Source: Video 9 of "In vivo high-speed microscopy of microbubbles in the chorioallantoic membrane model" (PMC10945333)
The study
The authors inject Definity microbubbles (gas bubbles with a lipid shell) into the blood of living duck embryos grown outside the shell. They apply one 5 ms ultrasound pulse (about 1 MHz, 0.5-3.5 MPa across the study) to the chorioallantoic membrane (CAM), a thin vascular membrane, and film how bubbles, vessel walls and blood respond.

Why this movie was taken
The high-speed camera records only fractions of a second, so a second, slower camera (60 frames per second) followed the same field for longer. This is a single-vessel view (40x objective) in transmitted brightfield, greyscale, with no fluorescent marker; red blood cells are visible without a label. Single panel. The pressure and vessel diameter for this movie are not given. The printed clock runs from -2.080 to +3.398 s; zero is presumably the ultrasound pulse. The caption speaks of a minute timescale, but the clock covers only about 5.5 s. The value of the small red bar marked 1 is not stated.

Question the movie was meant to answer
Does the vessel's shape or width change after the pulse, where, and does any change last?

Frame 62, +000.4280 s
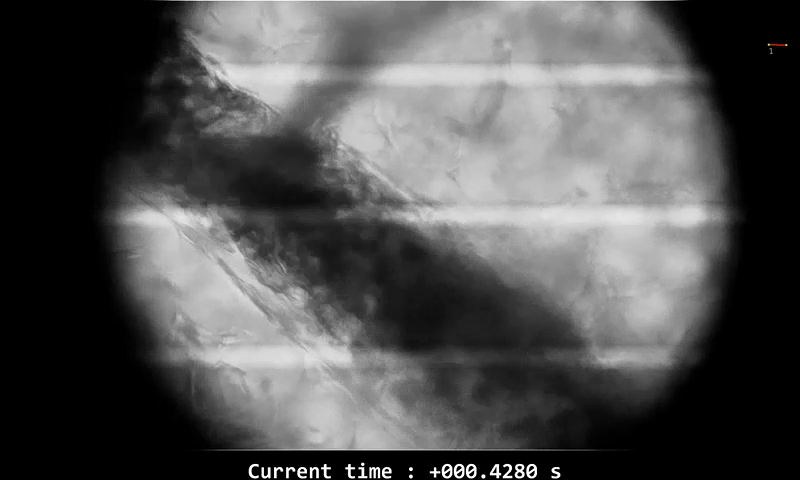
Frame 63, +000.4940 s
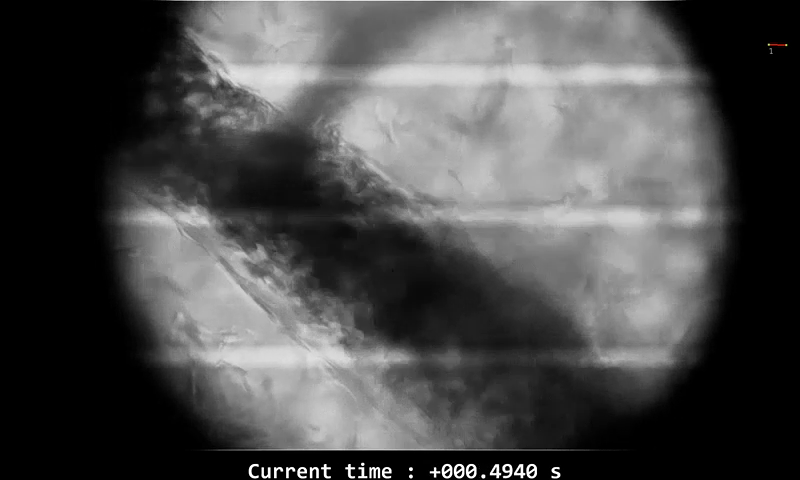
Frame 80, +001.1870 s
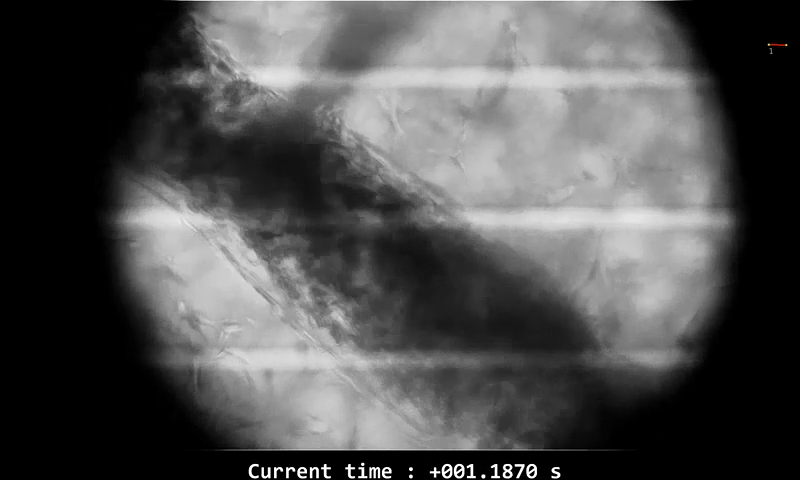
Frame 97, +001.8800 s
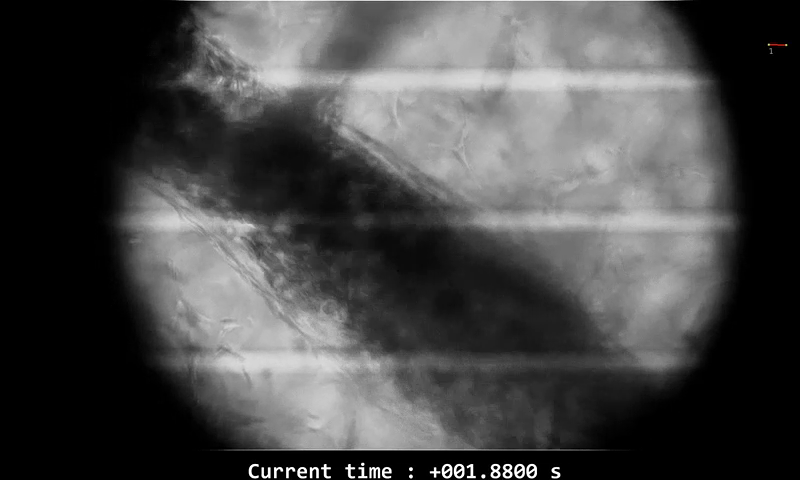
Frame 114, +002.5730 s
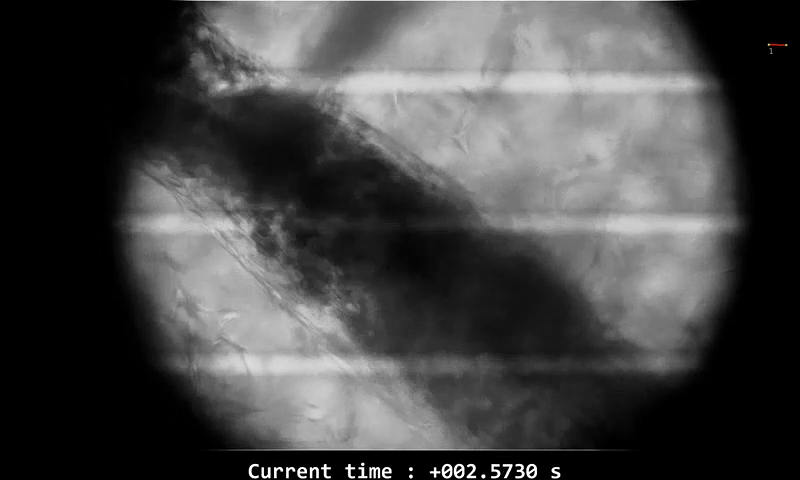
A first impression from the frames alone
Reversed flow coexists with a distended vessel and outlasts the widening. Seen: near-wall blood runs toward the junction after the jolt, opposite to before, and still does so at the end although width has nearly levelled off since about frame 114. Inference: filling of this widening segment could draw blood backwards at first, but should fade at the plateau. A simple large leak upslope should lower local pressure and deflate the vessel. Together, distension and persistent reversal fit better with higher pressure arriving from the former downstream side, or with an outlet or pocket still filling outside the visible plane. The network may have been rerouted by a single pulse.

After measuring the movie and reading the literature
Blood keeps running backwards after vessel widening slows
After one ultrasound pulse with microbubbles, blood in a duck-embryo vessel reversed and was still flowing backwards at much the same speed when the vessel had almost stopped widening, so filling of the visible stretch cannot be all that draws it back.

What could not be tested comes first: no leak is visible, pressure and wall stiffness were not measured, and no wider view exists. The cause is therefore inference.

The movie follows one vessel in a duck embryo's membrane, with a side branch, across one ultrasound pulse. Before the pulse, red cells beside the lower wall ran away from the junction at about 41-47 px per frame, a weak but mostly consistent signal (5 of 6 blocks near the wall, 4 of 6 further in), and the side branch emptied into the junction. Afterwards the same layer ran toward the junction in 79 of 83 frame pairs, or 75 of the 78 well-correlated ones. Kymograph streaks are continuous and tissue is nearly still, so this is not a sampling trick.

Does the reversal fade with the widening? Not in step. Width went from about 85 to 160 px. The growth rate fell from 0.72 to 0.09 px per frame while reverse speed stayed near 14, though it ended about a quarter below its peak. With simple geometry, filling of the visible stretch could take up 32-64% of the reverse flow at frames 63-80, but 3-6% at frames 115-134. The rest must leave the visible stretch. The parent segment moves up-left in 7 of 7 boxes to frame 106 and 5 of 7 afterwards, the two exceptions being weak.

This supports the first reader's idea of an outlet or pocket beyond the view. Higher pressure from the former downstream side is less favoured: the side branch slowed from 25 to 16 px per frame but recovered to 23. Its last second is unresolved. The claim that a leak must deflate the vessel is doubtful here, because the authors report that sustained reversals always came with leakage and that every vessel was dilated at one second. An upslope leak with a slack wall would explain both; neither was seen.

One of three other movies opened shows a repeat: in Video S7 flow flips and stays reversed after width returns, but its speed falls as the vessel narrows. The other two could not be resolved, and no control movie was opened.

The paper treats sustained reversal and dilation as known classes, and Fig. S8B draws both in another vessel. Fig. S7C, which shows this vessel, marks only dilation. A mouse tumour study reports reversal and dilation too (PMC9800738). The finding is real, in one vessel, and mostly of a known kind. What is added is its time course against widening.

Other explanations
1. Filling of the visible widening segment: may contribute substantially at frames 53-106 (21-64%), cannot be the main late driver (3-6%, frames 115-134). 4% as sole cause.
2. Higher pressure from the former downstream side (first reader's favourite): explains distension and reversal together, and the tributary's early slowing from 25 to 16 px/frame fits it. Its recovery to 23 does not. 20%.
3. A pocket or distensible bed filling off-field upslope, not a true outlet: same picture in view; cannot be excluded. 15%.
4. Pull toward the marked bubble site (the authors' hypothesis): Fig. S7C puts the bubble beside the right wall past the junction, and parent flow runs away from it; camera registration is approximate. 4%.
5. Artefact (aliasing, drift, focus, compression): tissue near 0, continuous streaks. 2%.

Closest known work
PMC10945333 (source, opened): sustained reversal and dilation as event classes, both drawn in Fig. S8B. Left as new: this vessel's reversal and its time course against widening. PMC9800738 (opened, passages only), the nearest independent paper: antivascular ultrasound in mouse tumour vessels, with dilation, leakage and flow reversal in disrupted and connected up- and downstream vessels, then shutdown. Same kind of event; differs in tissue and repeated exposure, and the passages read show no comparison of flow with filling. PMC3197572 (not opened, abstract opening only): laser rupture of one arteriole with bleeding and blood-flow change; a lead. PMC10405856 (not opened): review of vascular shutdown.

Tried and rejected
My first count of reversed pairs was circular and has been replaced: the flag dropped large positive values. Tributary arrest: first pass gave zeros near the junction; stronger static removal showed inward flow to frame 106. Heartbeat in reverse speed, to tell artery from vein: strongest peak near 15 Hz, the sampling limit, so uninformative. New dark rim as static spilled blood: it moves at a slow wall-like speed, (-7,-3) at (430,230), but (520,270) and beyond are near 0, so only the inner rim is shown to be flowing. Claim that flow is uncoupled from width: narrowed, since S7 slows as it narrows. The step in mid width near frame 62 is partly a threshold effect at a grey rim. S12 pre-pulse and S8 directions unresolved.

